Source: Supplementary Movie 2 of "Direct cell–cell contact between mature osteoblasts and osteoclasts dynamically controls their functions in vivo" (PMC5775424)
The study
The authors use intravital two-photon microscopy in the skull bone of living, anaesthetised mice to film bone-forming mature osteoblasts and bone-resorbing mature osteoclasts together, and ask how the two cell types are arranged, how they interact, and how osteoclast activity relates to this.

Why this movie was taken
It images bone-resorbing activity under control conditions (no parathyroid hormone) in a female Col2.3-ECFP/TRAP-tdTomato mouse. Cyan is ECFP in mature osteoblasts; red is tdTomato in mature osteoclasts; blue is bone (second harmonic signal). Green is pHocas-3, an injected pH-sensing probe that fluoresces in acidic places and so reports local acid secretion for bone resorption; green overlying red may look yellow. There is a single panel, one visual field. By the methods, frames are projections of image stacks (3 µm steps, 50–150 µm below the skull surface) taken every 5 min. The printed clock (h:min:s) runs from 0:00:00 to 6:00:00. Scale bar 25 µm.

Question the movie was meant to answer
Where and when does the acid signal appear on osteoclasts, and does it differ with their position relative to osteoblasts?

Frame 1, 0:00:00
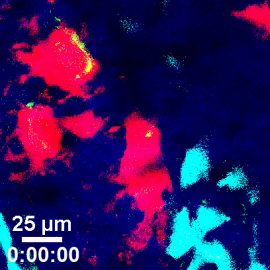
Bone is being remodelled here by two opposing cell types. Osteoclasts, large multinucleated cells marked by TRAP-tdTomato, resorb it; osteoblasts, marked by Col2.3-ECFP, lay down collagen matrix that mineralises. From other work, a resorbing osteoclast seals itself to bone and pumps protons through V-ATPases in its ruffled border, dissolving mineral so that proteases such as cathepsin K can digest the exposed collagen. pHocas-3 fluoresces where that acid collects, so it separates osteoclasts that are resorbing from those merely present. The movie asks whether acid secretion depends on an osteoclast's position relative to osteoblasts, without added parathyroid hormone.

At the start, resorption is uneven between cells and within them. The osteoclast farthest from the main osteoblast group carries a curved acidic band, roughly 25 µm long, along one margin, while most of its body lacks strong signal; this suggests one localised resorption zone. Its neighbour below has a small patch at its edge and faint speckle, and the small cell beside that shows almost none. The elongated osteoclast closest to the osteoblasts, within a few micrometres in projection, has only one small acidic spot. This hints that osteoblast proximity goes with low acid secretion, but one time point and few cells cannot establish it, and projection cannot prove contact.

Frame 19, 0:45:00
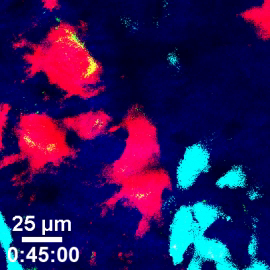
Acid secretion is being relocated within osteoclasts over tens of minutes, while the cells largely stay in place. The osteoclast farthest from the main osteoblast group keeps its acidic margin throughout, but pHocas-3 signal thickens at the lower end and becomes patchier above, suggesting a sustained resorption zone whose pumping shifts locally. In its neighbour below, faint speckle gathers into an arc with two stronger foci, while the patch at its upper edge fades as that edge withdraws. Probably new ruffled-border domains are assembling as acid at the abandoned site disperses or is buffered. The small osteoclast gains a weak focus from about 0:15, so it was not permanently inactive.

The elongated osteoclast nearest the osteoblasts loses its upper acidic spot by about 0:30, while a faint cluster lower down sharpens from about 0:35. Old and new sites lie at a similar distance from the nearest bright osteoblast, roughly 22–24 µm, so this is a shift within the cell rather than toward or away from osteoblasts. It also reshapes, pulling in its lower processes. Proximity of the cell therefore does not abolish acid secretion, though signal there remains sparse; the osteoblasts themselves barely move.

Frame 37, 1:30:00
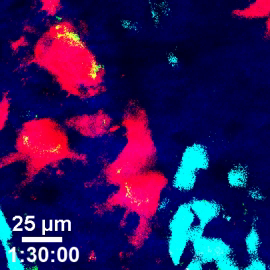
Osteoclasts are keeping their resorption sites for tens of minutes while remodelling acid secretion within them. In the osteoclast farthest from the main osteoblast group, the acidic margin resolves into two domains: the upper one broadens while the lower one narrows and shifts toward the cell edge. The opposite side pulls in its processes, so protrusions and acid-secreting zones appear to be regulated separately. The neighbour below keeps its two-focus arc, supporting a sustained resorption zone rather than a brief pulse. The small osteoclast's weak focus strengthens to about 1:15, then weakens, though a trace remains at 1:30.

The clearest gain is in the elongated osteoclast nearest the osteoblasts. Its sparse lower cluster grows from about 1:15 into an arc, mainly on the side away from them, as a lower process extends. This weakens a simple rule that proximity suppresses acid, although its signal remains weaker than in the far cell. Probably its ruffled border is expanding. A dim seam leaves open whether its two lobes are separate overlapping cells.

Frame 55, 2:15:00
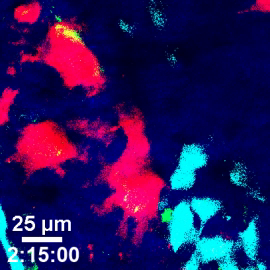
Osteoclasts are concentrating acid secretion into fewer sites while reshaping around them. In the cell farthest from the main osteoblast group, the upper domain persists as a compact marginal band while the lower one falls by about half by 1:50 and is nearly gone by 2:10. Its opposite flank retracts, so the sustained resorption zone probably stays anchored as other adhesions release. The neighbour below loses its left focus by about 1:50; its right focus condenses, then weakens, consistent with part of the ruffled border being dismantled. The small osteoclast loses its focus by 1:40, dims and fragments, so it may be thinning or leaving the imaged depth.

The osteoclast nearest the osteoblasts keeps its sparse arc. From about 1:50 its nearest corner also puts out a thin, dim tdTomato-positive process that crosses most of the 4–6 µm gap and meets an osteoblast's edge in projection at about 2:05. In other work, osteoclasts project synapse-like structures toward osteoblasts (PMC6443987); projection cannot prove contact here.

Two pHocas-3-positive bodies lacking tdTomato appear, one on that osteoclast's other side from 1:55, moving about 12 µm in 5 minutes, and one beside the osteoblasts from 2:05. This probe family is designed to bind bone (PMC6443987), so moving bodies are more likely phagocytes carrying probe in acidic vesicles than resorption.

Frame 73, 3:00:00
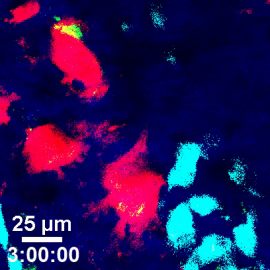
The osteoclast nearest the osteoblasts is retracting one end while sustaining acid secretion in another part. From about 2:20 its upper arm shortens by roughly 15 µm and thins to a pointed tail, while the corner facing the osteoblasts stays put. The thin process from that corner meets the osteoblast's edge in projection at about 2:35–2:45, and the osteoblast's foot edges closer, so the main gap narrows from about 5 to 2 µm. Meanwhile the lower arc gathers into two stronger pHocas-3 foci and roughly doubles its signal, about 17 µm from the nearest bright osteoblast. Probably actomyosin contraction is pulling in a weakly attached arm while the ruffled border stays anchored. Apparent touching at one corner does not silence the whole cell, though local inhibition near that corner remains possible.

The osteoclast farthest from the osteoblasts condenses its acidic band into a thick cap at its upper end, still the strongest in view, as the opposite flank's processes largely disappear. The neighbour below withdraws its outer margin and is nearly acid-free until about 2:50, when weak foci re-form a sparse arc.

The tdTomato-negative pHocas-3 body moves about 8 µm between 2:20 and 2:25 and is gone by 2:30, which fits a motile phagocyte better than a resorption pit.

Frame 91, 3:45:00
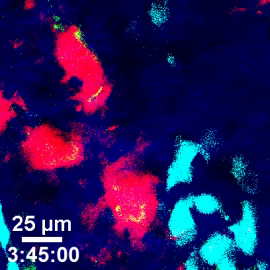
The osteoclast farthest from the osteoblasts is losing acid secretion at one end while building it at the other. Its upper pHocas-3 cap holds until about 3:20, then breaks up as that end withdraws a few micrometres, leaving a thinner line along the upper flank. Meanwhile the lower end advances roughly 8 µm, and its faint spot sharpens into a line about 10 µm long, so both ends are acidic at 3:45. Probably ruffled border is being dismantled in one place as another assembles near the advancing end. Two small foci beyond the retreating edge have kept their places since early in the movie; the nearer one lay at the cell's margin and is now uncovered, so they are not simply acid left by this withdrawal. Its neighbour below strengthens the arc along one flank from about 3:20.

The osteoclast nearest the osteoblasts pulls its facing corner back about 4–5 µm and loses the thin process there by about 3:25, widening the gap to roughly 6 µm. Its acidic signal about doubles. This order would fit relief from contact inhibition, but the rise had begun while the cells were close, so cause is not shown. The osteoblasts also reshape modestly: one narrows, and two neighbours become joined by an ECFP-positive bridge, perhaps overlapping processes rather than true contact.

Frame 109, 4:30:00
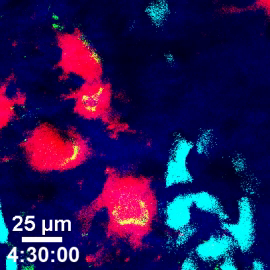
Acid secretion is consolidating into continuous curved bands in all three larger osteoclasts. In the cell nearest the osteoblasts, scattered pHocas-3 foci join into a U about 20 µm across, its base solid by about 4:05–4:15, while an isolated upper focus fades and the upper tail disappears. Probably separate ruffled-border patches are merging, with acid collecting around the edge of one resorption zone. Its signal has about doubled since 3:45 and now covers more area than in either other cell. The gap to the nearest bright osteoblast is still only about 7 µm, so this is the clearest evidence here against simple suppression by proximity. Its neighbour's arc also sharpens into a continuous curve.

The osteoclast farthest from the osteoblasts turns its lower line into a loop by 4:30, as a process extends roughly 15–20 µm beyond that end. Its waist narrows, so stretching, or two overlapping cells, is possible. Acid also spreads along the upper flank, so both domains remain active. The small osteoclast's last tdTomato-positive remnants disappear by about 4:10; it has probably left the imaged depth, though absorption into another cell cannot be excluded.

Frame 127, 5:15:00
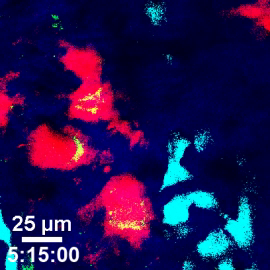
The osteoclast farthest from the osteoblasts is moving its resorption to the lower end. pHocas-3 along the upper flank is almost gone by 4:45, while that lobe withdraws about 10 µm, leaving a thin tail. The lower lobe widens, its acidic loop opens into two diverging lines with roughly twice the earlier signal by 5:15, and the leading process advances roughly 10 µm toward the osteoblasts. Coordinated dismantling and assembly of ruffled border is likely; in other work osteoclasts can resorb while moving, making new ruffled border toward the leading edge (PMC8042231). The foci beyond the upper edge stay put although the cell is now well clear, favouring retained probe or another source over its own pumping.

Its neighbour's arc thickens as the opposite margin pulls in a few micrometres, and from about 5:05 a dim, acid-free process begins to spread beyond the arc. The osteoclast nearest the osteoblasts rounds its upper end; its acidic U becomes more diffuse, but the base persists. Another osteoclast, far from the main osteoblast group, spreads back into view from the field's edge, where it was also visible early on. The visible part shows no acid, but most of the cell may lie outside, so this only hints that distance is not sufficient for secretion.

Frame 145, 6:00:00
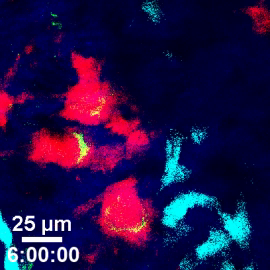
The osteoclasts end the movie still secreting acid, but with more restricted sites. In the cell farthest from the osteoblasts at the start, the upper line of the acidic loop breaks up from about 5:30, leaving mainly a short arc on the lower flank facing the osteoblasts by 6:00. Its upper lobe keeps shrinking as the lower one broadens, so ruffled border is probably being dismantled selectively.

Its neighbour now has the most intense acidic band, which lengthens and shifts outward about 3 µm. Its dim, probably thin, acid-free process grows to roughly 20 µm and meets the other's leading process in projection from about 5:50; overlap does not prove contact or fusion. Protrusion again proceeds without local pumping.

The osteoclast nearest the osteoblasts tapers its upper end, and its acidic base thins to a curved rim. The distant osteoclast at the field's edge withdraws, still without visible acid. Across six hours, proximity alone does not silence secretion: the near cell was weakest at first but held the largest acidic area from about 3:45 until nearly the end. Its strong phase followed loss of the thin process that had apparently touched an osteoblast. That fits contact inhibition, but its signal was also low earlier with no visible touching, so the test is not clean.

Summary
Osteoclasts resorb bone by pumping acid into sealed zones against its surface, while osteoblasts build new matrix. Here pHocas-3 shows that acid secretion was patchy within each osteoclast and moved repeatedly over tens of minutes to hours. At 0:00 the osteoclast farthest from the main osteoblast group held a marginal acidic band. This condensed into an upper cap by 3:00, then broke up after 3:20; a lower site formed a loop by 4:30 and a short arc by 6:00, as the upper lobe shrank and the lower one grew. Its neighbour built a two-focus arc by 0:45, was nearly acid-free from about 2:30 to 2:50, then made the most intense band at 6:00. The osteoclast nearest the osteoblasts began with one spot, formed an arc from 1:15, drew back from an osteoblast after 3:00, made a U by 4:30 and ended with a thinner rim. Probably ruffled borders were dismantled and rebuilt while the cells reshaped. The osteoblasts changed shape but moved little.

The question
Partly answered. Acid appears in restricted spots, arcs and margins, at different times in each osteoclast. At 0:00 and 3:00 the far cell is strongly acidic, while the cell nearest the osteoblasts is weaker. From about 1:50 to 3:20 that near cell extends a thin process that intermittently meets an osteoblast in projection, and the main gap narrows to about 2 µm. After withdrawal to roughly 6–7 µm its acid rises about fivefold, from 3:00 to 4:30, giving the largest acidic area in view. That fits the published view that osteoclasts touching osteoblasts do not resorb (PMC6443987). Two things keep it from being proof: signal was equally low or lower before 1:15, at a 4–6 µm gap without visible touching, and it had already begun rising while the cells were close. Simple distance is a poor predictor; contact is plausible but not cleanly tested with one near cell in projection.

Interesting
1. The far osteoclast moved its acid and its cell mass from one end to the other between about 3:20 and 6:00. This could be resorption coupled to crawling, which osteoclasts can do in culture (PMC8042231). I am confident of the shift, less of the coupling. Imaging actin with pHocas-3 would show whether sealing zones disassemble and re-form, or slide.

2. Two small pHocas-3 foci beyond that cell's upper edge keep their places through the movie, even with the cell well clear. By contrast, two tdTomato-negative pHocas-3 bodies crossed 8–12 µm in 5 minutes around 2:00–2:25. The fixed foci could be retained bone-bound probe, an unlabelled cell or autofluorescence; the moving bodies are probably phagocytes. A pH-insensitive control probe and a macrophage reporter would help separate these.

3. Two osteoclasts extended acid-free processes toward each other, overlapping in projection from about 5:50. This could precede contact or fusion, or be exploration. I am sure of the convergence only. Single-plane stacks, longer filming and two-colour cytoplasmic labels would test for mixing.

